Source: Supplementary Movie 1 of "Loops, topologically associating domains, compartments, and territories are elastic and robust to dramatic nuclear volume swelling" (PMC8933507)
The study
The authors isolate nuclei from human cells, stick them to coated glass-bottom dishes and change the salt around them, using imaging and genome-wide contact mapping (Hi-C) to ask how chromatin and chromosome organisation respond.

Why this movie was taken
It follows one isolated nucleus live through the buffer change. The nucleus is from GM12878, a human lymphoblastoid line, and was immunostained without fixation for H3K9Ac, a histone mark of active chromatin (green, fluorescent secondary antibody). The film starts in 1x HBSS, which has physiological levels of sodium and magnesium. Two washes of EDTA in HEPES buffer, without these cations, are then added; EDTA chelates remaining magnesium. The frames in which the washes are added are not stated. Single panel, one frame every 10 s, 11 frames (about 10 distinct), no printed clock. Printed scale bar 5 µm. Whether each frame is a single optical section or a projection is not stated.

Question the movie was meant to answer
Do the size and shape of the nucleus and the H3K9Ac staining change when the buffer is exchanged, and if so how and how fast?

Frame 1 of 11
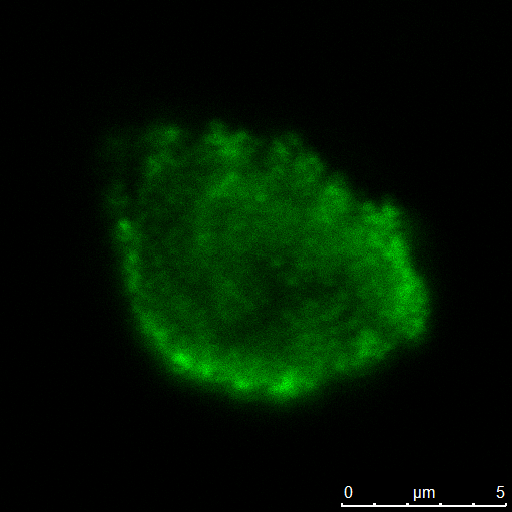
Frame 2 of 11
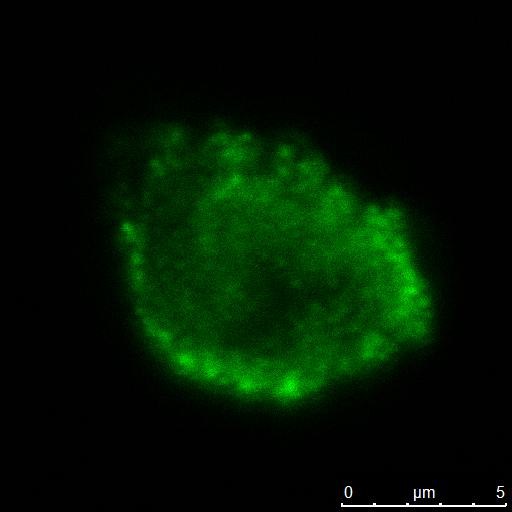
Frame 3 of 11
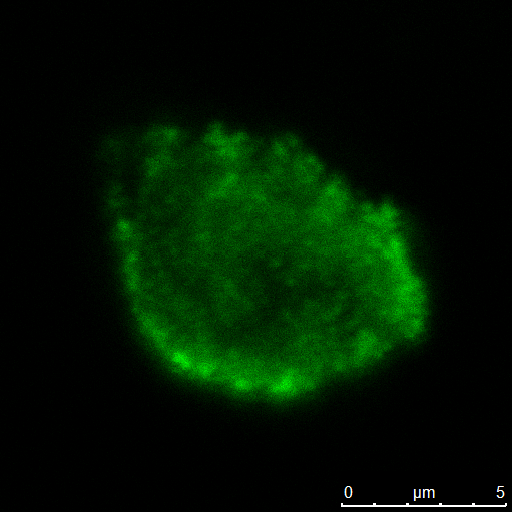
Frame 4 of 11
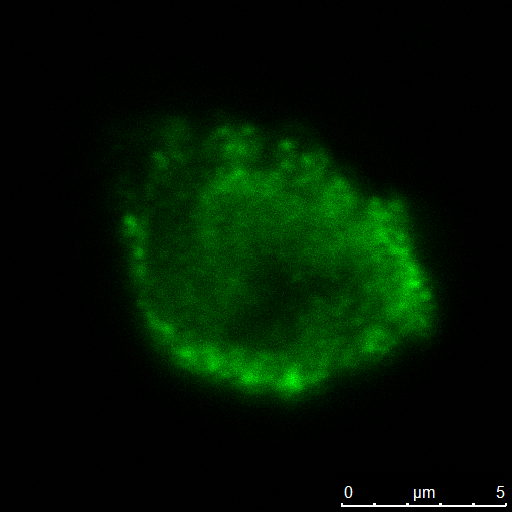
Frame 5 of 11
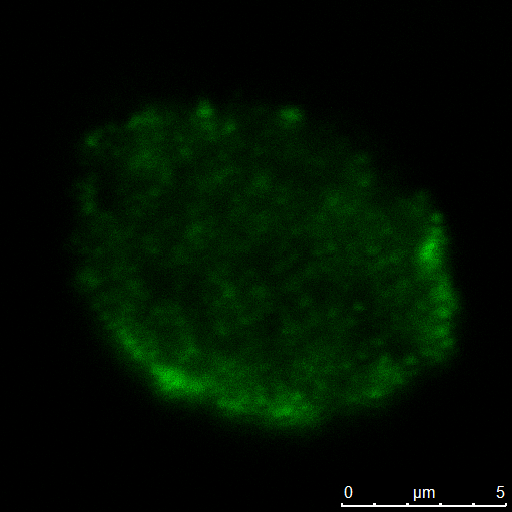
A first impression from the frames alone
The displayed order looks scrambled; reordered, three swellings with recoils become one smooth rise. Seen: frames 6, 8 and 9 are each smaller and brighter than the frame shown before them, and frame 3 is nearly frame 1. Two clumps on the top border can be followed through frames 6, 5, 9, 8 and 7. By eye their separation grows slightly in that order, as do the outlined area and the dimming. Size, local spacing, brightness and spot pattern are partly separate measures, and all favour 1, 3, 2, 4, 6, 5, 9, 8, 7, 10. Inference: file or export misordering is more likely than repeated contraction. Rates and any wash assignment taken from the displayed order would be wrong. A gel that reverses faithfully while mixing is uneven could look similar, so this is not proven.

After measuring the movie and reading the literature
Swelling nucleus recoils twice; scrambled frames not shown
In the published order this one nucleus swells, shrinks back part-way twice and swells again while salt is washed away; a springy nucleus in unevenly mixed salt explains this at least as well as frames saved in the wrong order, and only the original time stamps could settle it.

The test that would settle frame order, original time stamps, could not be run. What follows concerns 1 nucleus in 1 movie.

When salt is removed, an isolated nucleus swells as its charged chromatin pushes apart. Here it does so unsteadily. Area is flat in frames 1-4, jumps in 5, falls in 6, jumps in 7, falls through 8 and 9, and rises in 10 and 11. Interior texture shrinks with the outline, almost equally on both axes, so this is not an outline or focus artefact. Signal rises in all 3 shrinking steps. The observation is confirmed, as 2 recoils between 3 swellings.

The inference of scrambled frames is weaker. In a reversible gel, size, brightness and spot layout are one variable, and sorting by it always looks smooth. A simulated nucleus that truly recoiled was sorted into exactly the reader's late sequence. The paper shows what appears to be this nucleus regaining its compact pattern in HBSS.

Only something irreversible can date frames. With size removed, a steady fade of 0.7% per frame fits displayed order much better than the proposed order (residual 0.0046 against 0.0098), in 9 of 10 measure variants and in every leave-one-out fit. The limits are real. There are seven frames; other orders fit better still; and the likelihood ratio falls to about 1 if there is no true fade. Frames 1-4 barely fade, so they do not validate the clock. Those frames, at constant size, line up best as 3-1-2-4, which is neither the displayed nor the reader's order. Stage or focus jitter could do that, or a genuine shuffle. Frame 7's 1.8-degree turn looks like a jolt from added liquid, but total rotation is the same in both orders.

Pixel values share one grey comb, without blocking and with independent noise, so a video decoding scramble is unlikely. Methods describe pipetting to a thin layer and washing by hand; that this makes local salt fluctuate is my inference and untested.

I put real recoils at about 65% and misordering at about 27%. The paper reports rapid swelling and endpoint reversal, not these recoils, in the parts I read and viewed. Decompaction by EDTA is known. What would be new is small: partial reversal within 10-20 s, in one nucleus. Rates should not be read from this movie without time stamps; a perfusion experiment with controlled salt steps would test the cause.

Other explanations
1. Frames misordered in file or export: about 27%. For: smooth reordering; frames 1-4 at constant size also look out of order. Against: circularity control, fade clock if the fade is real, and a shuffle that does not match alphabetical filename sorting (reasoned). The reader's exact early order is also not the best one.

2. Video decode-order scramble: under 5%, counted in rival 1. The permutation resembles one, but all 11 frames share one comb of 135 grey levels, red and blue are zero, there is no 8-px blocking and noise is independent. Looks lossless and stored frame by frame; the container itself was not available.

3. Focus jitter makes the recoils: under 5% as sole cause. Interior texture shrinks nearly isotropically with the outline. It may explain the frame 1-4 differences; no z-data to test.

4. Active contraction: under 2%, untested here; isolated nuclei in which passive swelling suffices (established knowledge).

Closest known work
Nearest, opened: PMC8933507, the source paper. Same: reversible swelling, dimming and recovery, apparently the same nucleus. Different: endpoints with deliberate return to HBSS. Left as new, if the order is true: 2 partial recoils in 1 nucleus during the wash itself.

PMC3694102, opened: chromatin of permeabilised HeLa cells compacts with Mg/Ca and mostly, not fully, decompacts with EDTA; measured by FLIM, not as size through a timed wash.

PMC8005988, abstract only: reversible ion-driven gel volume changes, a review.

PMC10786458, abstract only: reversible chromatin displacement under heat gradients, no area change.

No paper on frame order in this movie was found.

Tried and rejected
Duplicate or interpolated frames: rejected, independent noise. Decode-order scramble: unlikely. Far-background level as a clock: falls 3, 1, 2, 4 but rises again in 10-11, unusable. Similarity versus lag after removing size: residual 0.116 with or without displayed lag; proposed lag 0.112, 359th of 1252. Core-intensity fade: mixed. Quadratic size-only law: residual 0.0095, does not replace the time term. Fade in frames 1-4 as a control: too weak to validate the clock. Rotation as an order test: no difference in total path. Original time stamps: not available.

